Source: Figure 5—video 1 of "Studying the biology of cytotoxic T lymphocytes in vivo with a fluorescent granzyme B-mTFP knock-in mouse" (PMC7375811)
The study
The authors made a knock-in mouse in which granzyme B, a protein of the cytotoxic (lytic) granules of killer T cells, is fused to the teal fluorescent protein mTFP, and tested its use for imaging these cells in culture and in living animals.

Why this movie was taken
It is part of the live imaging of the immune response to foreign tissue. A pancreatic islet from a DBA/2 donor was transplanted into the anterior chamber of the eye of a knock-in mouse (C57BL/6 background), and imaged in the anaesthetised mouse, apparently 14 days later. Confocal maximum projection of 11 planes covering 40 µm, about 32 min; the printed clock is h:min:s. Bright green: GzmB-mTFP in lytic granules of cytotoxic cells. Faint green and red: autofluorescence. The first part shows the overall view; the second part starts zoomed in on the upper right area of the islet. Scale bar 50 µm in the overall view.

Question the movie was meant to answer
What do the GzmB-mTFP cells in and around the transplanted islet do over time, and how much detail can be resolved inside them?

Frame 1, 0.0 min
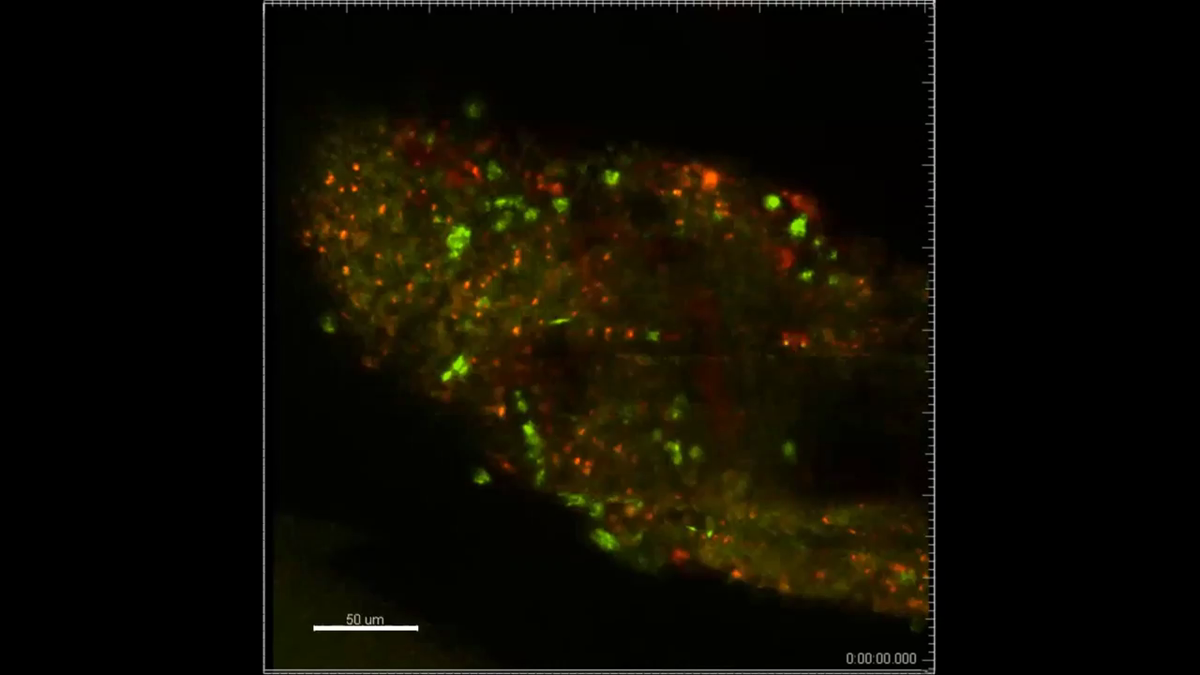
The recipient's cytotoxic cells have already infiltrated the foreign islet and carry granzyme B. GzmB-mTFP marks several dozen cells or small groups, some along the graft margin and others apparently within it, although a 40 µm projection cannot separate cells inside the tissue from those lying over it. Because only the host carries the knock-in, every labelled cell is the recipient's. Most are probably CD8 T cells primed against the mismatched DBA/2 MHC, but NK cells also make granzyme B.

In killer T cells generally, recognition of a target draws the lytic granules toward the contact, where they release perforin and granzyme B; perforin lets the granzyme enter and trigger apoptosis. The islet's endocrine cells and donor vessel cells are potential targets here, and the cornea serves as a window onto them.

Many labelled cells are about 7–10 µm across, as expected for lymphocytes, and in several the signal is patchy, consistent with granules packed into part of the cytoplasm. Some are rounded and some drawn out into thin streaks, perhaps crawling or squeezed along vessels or matrix; others sit in clumps. Autofluorescence outlines the graft tissue. A single frame cannot show migration, arrest or killing, so the movie will test which cells move and whether granules can be followed inside them.

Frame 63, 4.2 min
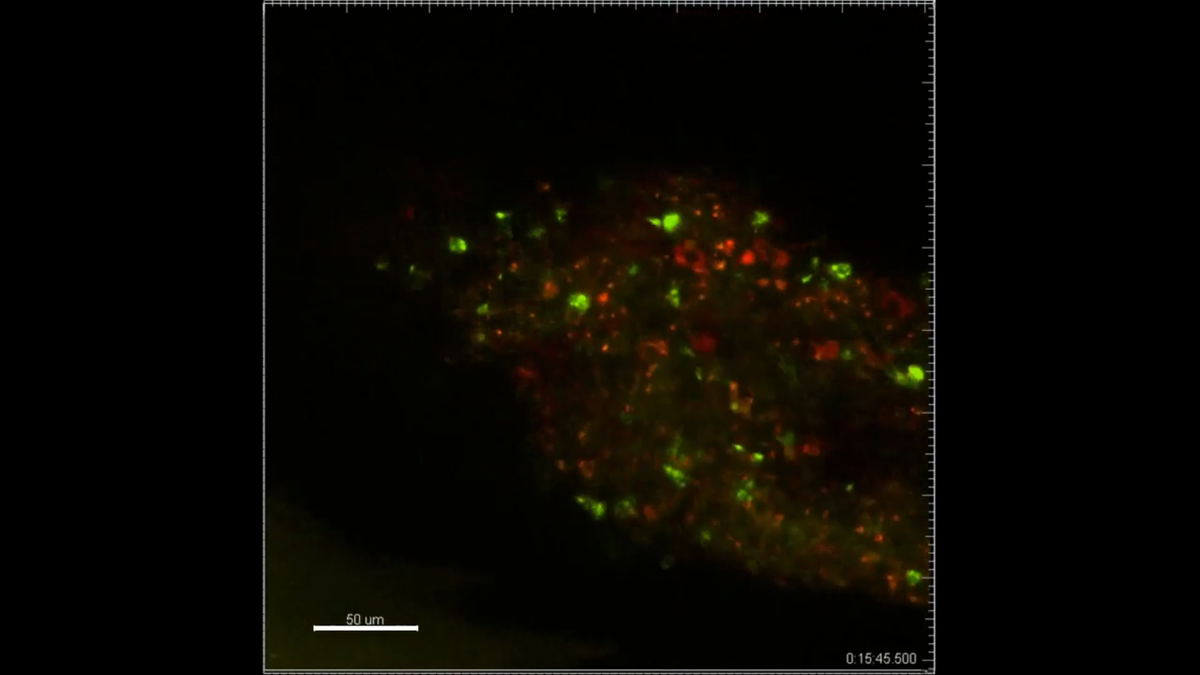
Over nearly 16 minutes by the printed clock, the infiltrating cells divide into movers and stayers. A bright cell near the graft's upper margin crawls steadily along it, ending about 30 µm farther from the tip relative to a nearby autofluorescent body, roughly 2 µm/min, while a bright cell or tight pair in the upper part of the graft and a very bright body at the lower margin, seen from about 1 to 13 min, hold their sites.

Another cell, hazy at 3 min and bright by 5 min, lies against an autofluorescent body, curving around it from about 6 min with no measurable gap between roughly 7 and 9 min. It then becomes compact and after 11 min sits 3–5 µm away, so any contact lasted minutes, though a projection cannot prove they touched. Near the upper margin, a compact cell shows thin GzmB-mTFP extensions at about 11, 12, 13 and 16 min that are absent in between; recurrent protrusion or brief displacement of one focal plane could each explain them.

In other tissues, T cells that recognise antigen often slow or stop, but adhesion or confinement would look similar. No target death is evident.

The loss of labelled cells at the graft's tip and lower margin from about 13 min is not departure or death: autofluorescence fades too, so that tissue has probably left the imaged depth.

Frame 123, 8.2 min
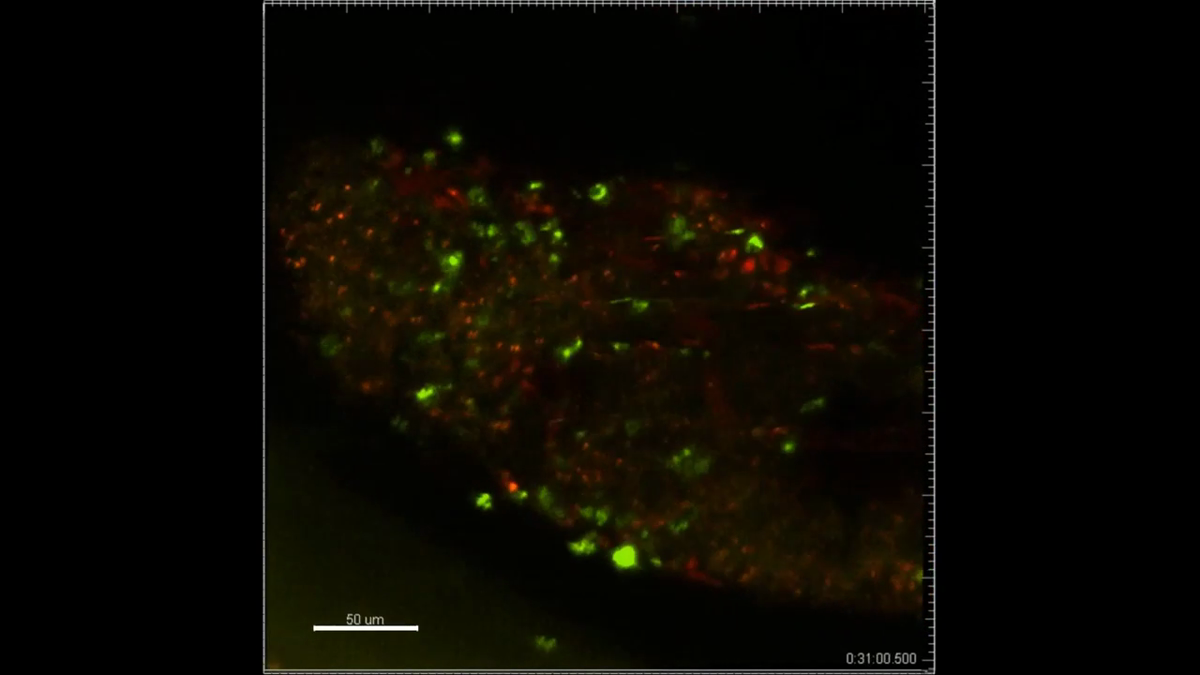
The infiltrate stays in the graft, with long-lived attachment at some sites and slow movement at others. The cell beside the autofluorescent body is already several micrometres from it and mostly round, blurs to a haze at about 19 min, returns bright by 21 min, then stretches and shifts away by roughly 14 µm by 28 min, about 2 µm/min, while its neighbours hardly shift. It has probably repolarised and resumed crawling; its earlier stay could have been target inspection or engagement, but no target visibly dies. The crawling cell at the upper margin advances several micrometres more by 21 min, then largely stops.

The graft's tip returns at about 21 min with its labelled cells, supporting the idea of a depth shift. With it returns the very bright cell or tight cluster at the lower margin, about 11 µm across and within a few micrometres of where it stood earlier. It has therefore probably held that site for most of the recording. At the upper margin, GzmB-mTFP surrounds a dark centre, probably granule-bearing cytoplasm around a nucleus.

At the last step the brightest upper-margin cell turns faint as autofluorescence beside it weakens, so it has probably left the imaged depth. Parallel streaks in both granzyme and autofluorescence are probably motion smear, which weakens earlier streaks and thin extensions as evidence of cell shape.

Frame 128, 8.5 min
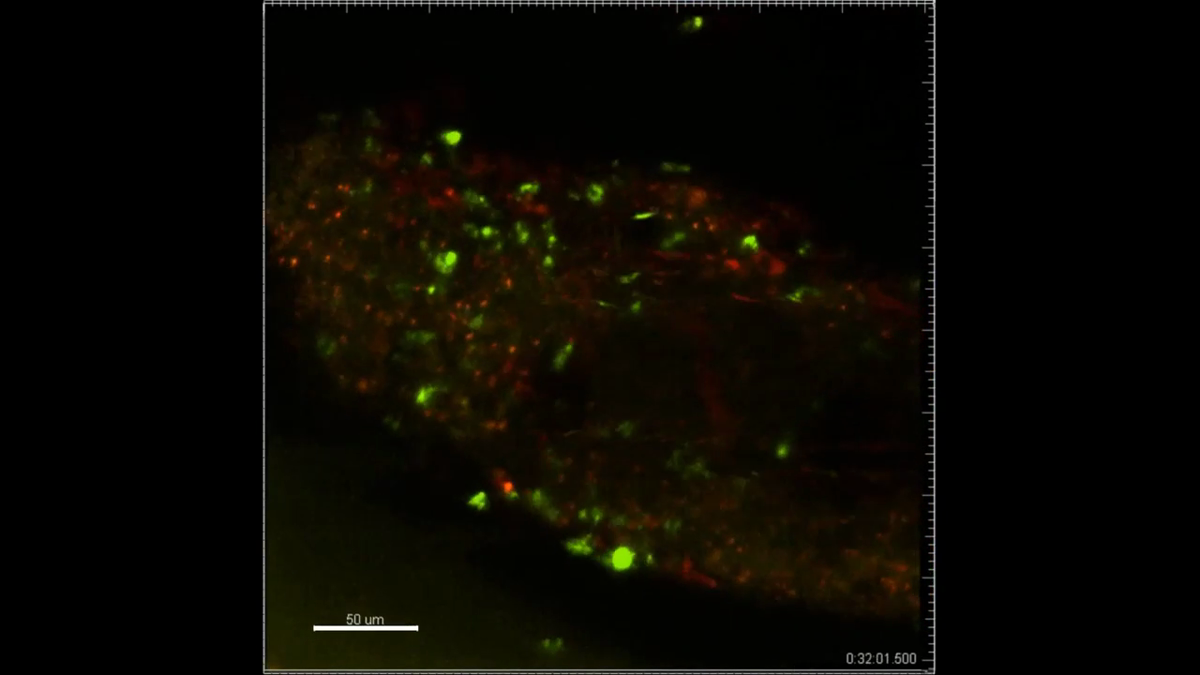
Over this last minute of the overview, the infiltrating cells remain attached while some keep remodelling their shape. An elongated cell near the middle of the graft curves into a crescent, then straightens within a minute, yet its centre moves only about 4 µm, much of which its neighbours share as tissue drift. It is probably reshaping its actin cortex while probing or squeezing through the tissue, though motion distortion could add to the bend.

The very bright body at the lower margin remains round and in place, consistent with a strongly granzyme-loaded, arrested cell or a cluster. A nearby cell shows separate GzmB-mTFP patches, probably clustered granules, but single granules and their release cannot be resolved here.

Outside the graft, a barely detectable cell brightens at one site, and another appears at the field edge for a single frame. Depth shift or drift could explain both, since the graft's tip moves too. No target visibly dies.

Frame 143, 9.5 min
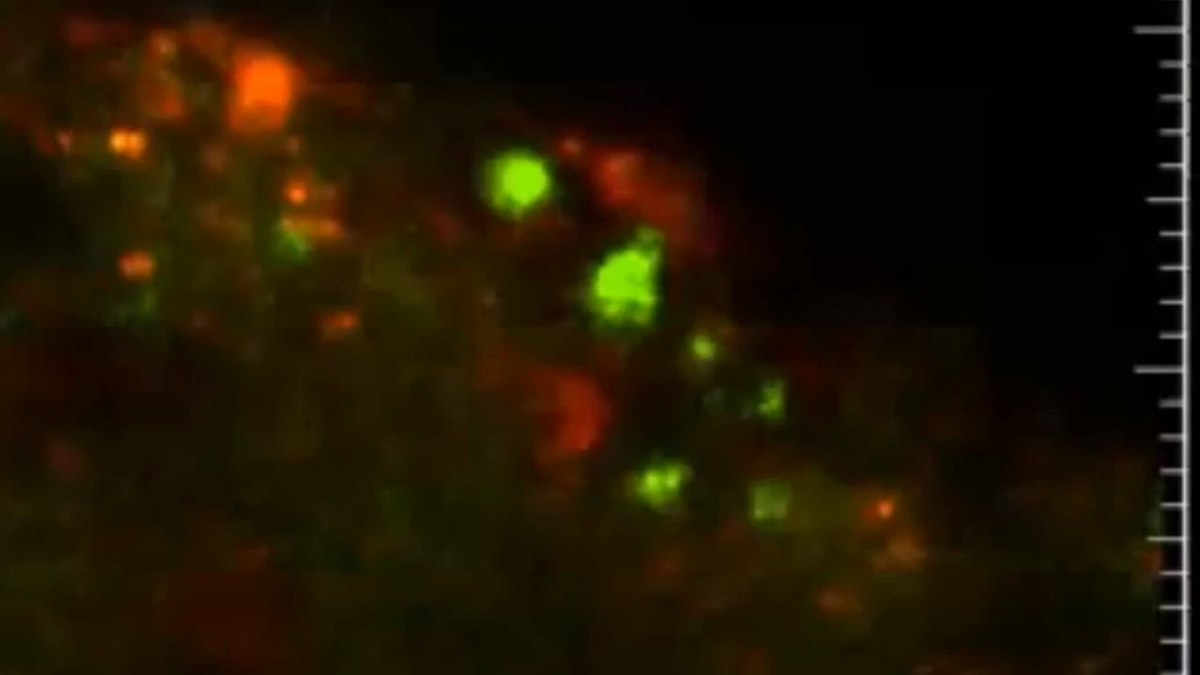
The movie now returns to the start of the recording and moves in on the upper right part of the graft: although no clock is visible, the cells and autofluorescent bodies match the overview at 0:00. Differences from the last overview frame are therefore not migration or sudden loading.

Cytotoxic cells gathered along this margin differ strongly in GzmB-mTFP signal. Two are very bright: one is round and about 7 µm across, as expected for a lymphocyte; the other, about 9 µm across and bearing a short projection toward the graft edge, perhaps a uropod or a probing protrusion, is the cell seen to crawl along this margin in the overview. Their signal reaches the display limit, so individual granules merge.

Four dimmer cells or cell parts lie within a few cell diameters. At least two show separate granzyme patches, probably clustered lytic granules with signal-poor cytoplasm or nucleus between them. Lower granzyme content, earlier release or greater depth could each explain the dimness.

Autofluorescent bodies lie nearby, but without a target-cell or death marker, contact and killing cannot be established. The next frames can test at closer range how the granules are arranged while a cell crawls.

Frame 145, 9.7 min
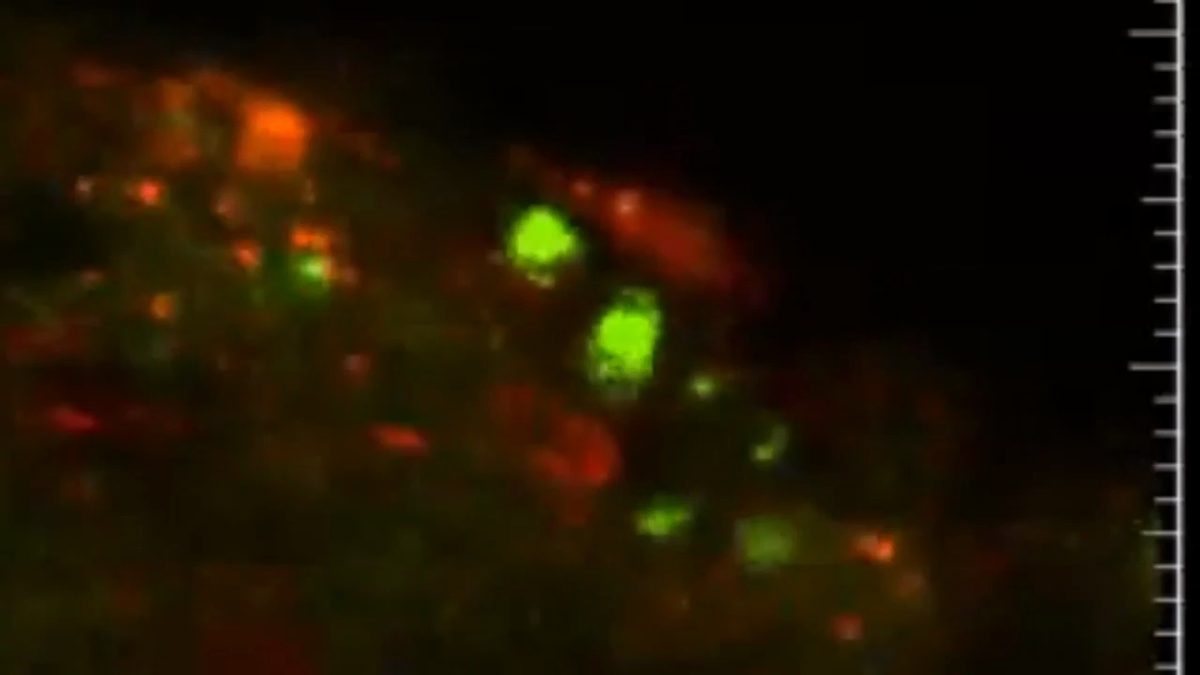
The cytotoxic cells stay attached along the graft margin while some reshape. Most of the apparent displacement is shared by dim cells and autofluorescent bodies, so it is tissue drift. Relative to them, the two brightest cells shift only a few micrometres, less than a cell diameter, which could be local crawling or different drift at their depth.

The cell with the projection has lost it and is now a smoother oval, so that was probably a transient protrusion or uropod drawn back into the cell body. The formerly round cell becomes slightly angular, with dim patches on the side away from the graft edge; adherent cells often remodel their cortex this way.

In one dim cell, GzmB-mTFP now curves around a dark centre, probably granule-bearing cytoplasm around the nucleus. A neighbour's separate patches merge into an elongated signal, and another's become diffuse. Granule movement or altered focus could explain these changes, but they do not establish polarisation toward a target or granule release. No killing is visible.

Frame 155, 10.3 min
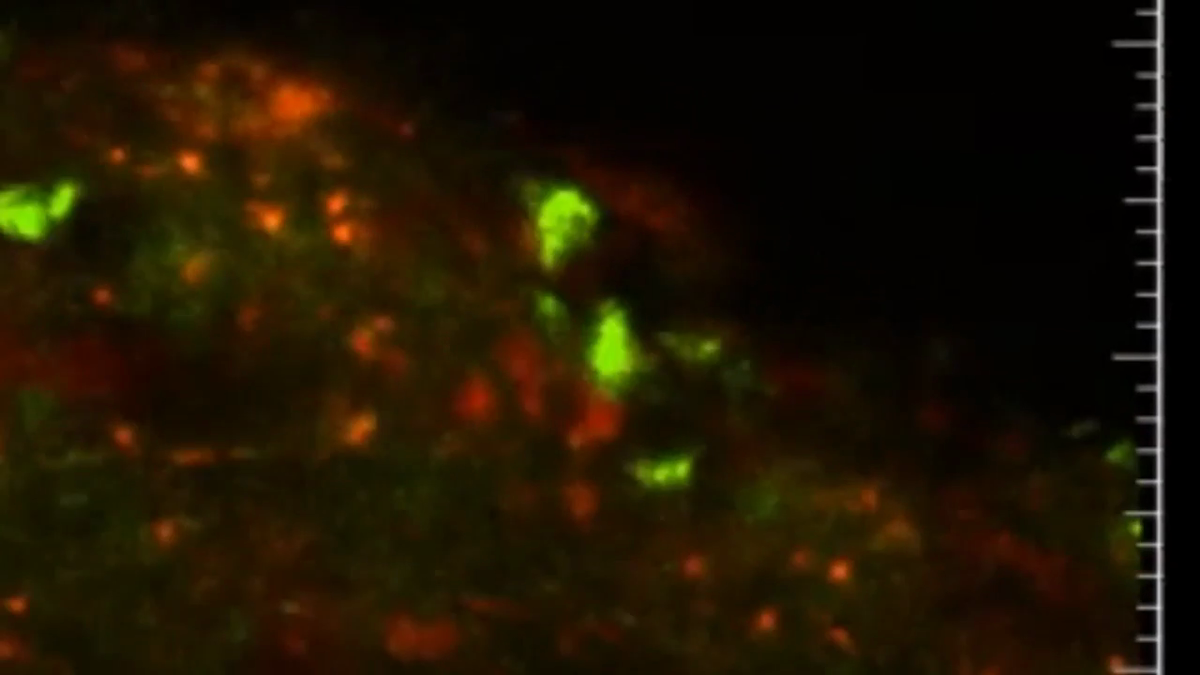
The cytotoxic cells along the margin are remodelling strongly without leaving it, as if probing the tissue around them. The smooth oval cell becomes triangular and gains a thin GzmB-mTFP-bearing streak toward the graft interior; the streak then appears separate, and the cell narrows while a dimmer patch persists beside it. This is probably a protrusion or trailing uropod joined by a granule-poor neck, but a shed fragment or second thin cell is possible. The upper cell turns from round to hook-shaped around a dimmer centre, probably the nucleus, with granule-rich cytoplasm to one side.

Deeper in the graft, one cell's signal gradually fades while the autofluorescent bodies beside it remain, so it may have crawled out of the imaged depth; lytic granule loss is unproven. A bright cell with a short projection enters at the left edge, farther than tissue drift and the slightly widening view explain, so either crawling or a depth shift contributed. The margin's autofluorescence also fades, favouring some depth shift. No target visibly dies.

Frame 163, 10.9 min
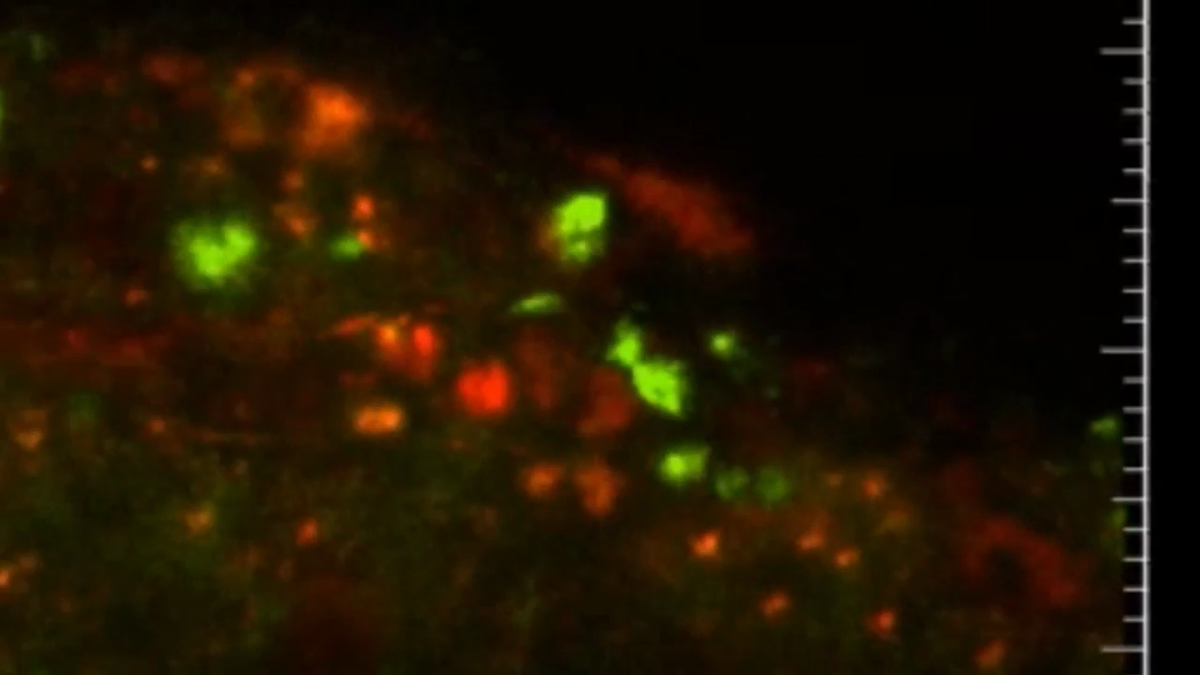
The lower margin cell now starts crawling along the margin. It broadens, becomes two lobes joined by a narrow neck and advances about 6 µm relative to a neighbouring autofluorescent body in roughly 1.5 min of recording, several micrometres per minute. It is probably squeezing forward while trailing a lobe, though two touching cells are possible. The nearby sliver stays behind, vanishing and returning, so it now looks more like a separate thin cell or fragment than this cell's protrusion.

The upper cell, by contrast, remodels in place. It rounds up, briefly shows spots around a darker centre, probably granules or granule clusters around the nucleus, then has its strongest GzmB-mTFP on the side facing the graft edge. Granules may have moved with the centrosome or been swept along as the cell changed shape; no target synapse is established.

Deeper in the graft, a faint haze sharpens into a bright rounded cell. Autofluorescence brightens too, favouring depth change over granzyme synthesis. No target visibly dies.

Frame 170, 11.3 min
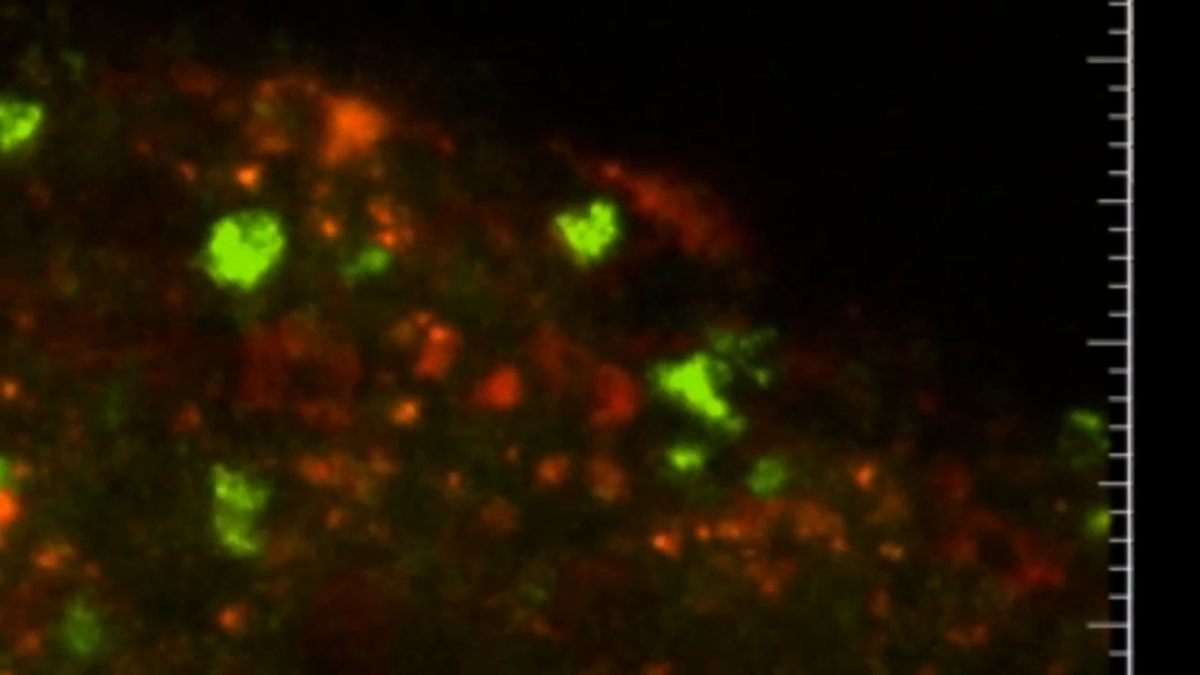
The lower margin cell keeps crawling past its neighbours while it reshapes, advancing about 6 µm in roughly 2 min of recording, whereas the upper margin cell and the dim cells hold their places. The smaller of its two lobes first thins at the neck, then is drawn into an irregular, branched body, which ends as a wedge with a short tail. This favours one cell extending and retracting processes as it advances over two touching cells, probably actin-driven squeezing. Beside it, a compact spot gives way to faint scattered GzmB-mTFP specks, perhaps granule clusters in a thin or deeper cell; release is unproven.

The upper cell evens out, then becomes knobbly, with packed granule clusters around a notch. Its earlier bias toward the graft edge is lost, so that was probably a passing arrangement rather than a stable synapse.

Deeper in the graft, the hazy cell sharpens into a bright round one, and others appear abruptly, including one with patchy granules. The autofluorescence pattern there changes at the same step, so a depth shift probably exposed them, rather than migration. No target visibly dies.

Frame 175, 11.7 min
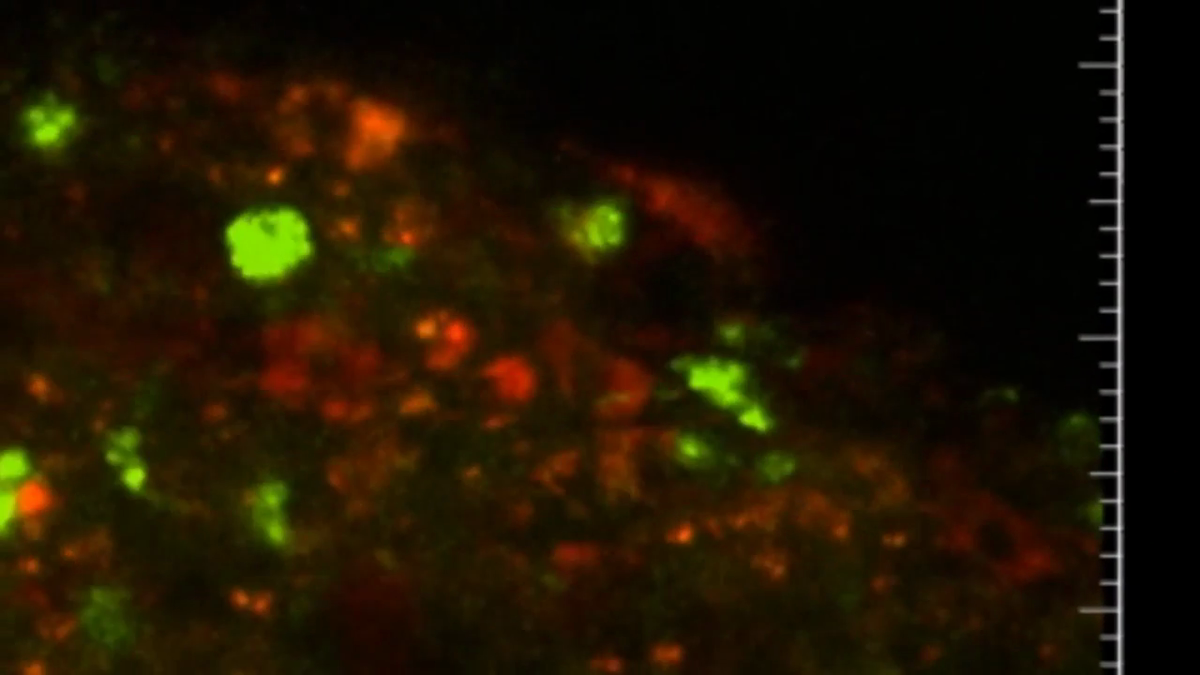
The lower margin cell goes on crawling as it draws out from a wedge into a narrow, beaded body, its centre advancing nearly 4 µm along the margin relative to a nearby autofluorescent body in about 1.5 min of recording. It is probably squeezing through a tight space, with granule clusters forced into a row, while the dim cells beside it stay put.

The upper margin cell keeps its notch, then dims at the last step to a partial ring around a darker centre, with weak patches on the side away from the graft edge. Granules around an off-centre nucleus would fit, but so would a change of depth; dimming alone is not degranulation.

Deeper in, the brightest round cell largely fills its granule-poor pocket and broadens slightly, while moving with the tissue. Farther from the margin, a chain of GzmB-mTFP clusters appears in one step beside a faint haze, perhaps a thin cell crawling or drifting into the imaged depth. No target visibly dies.

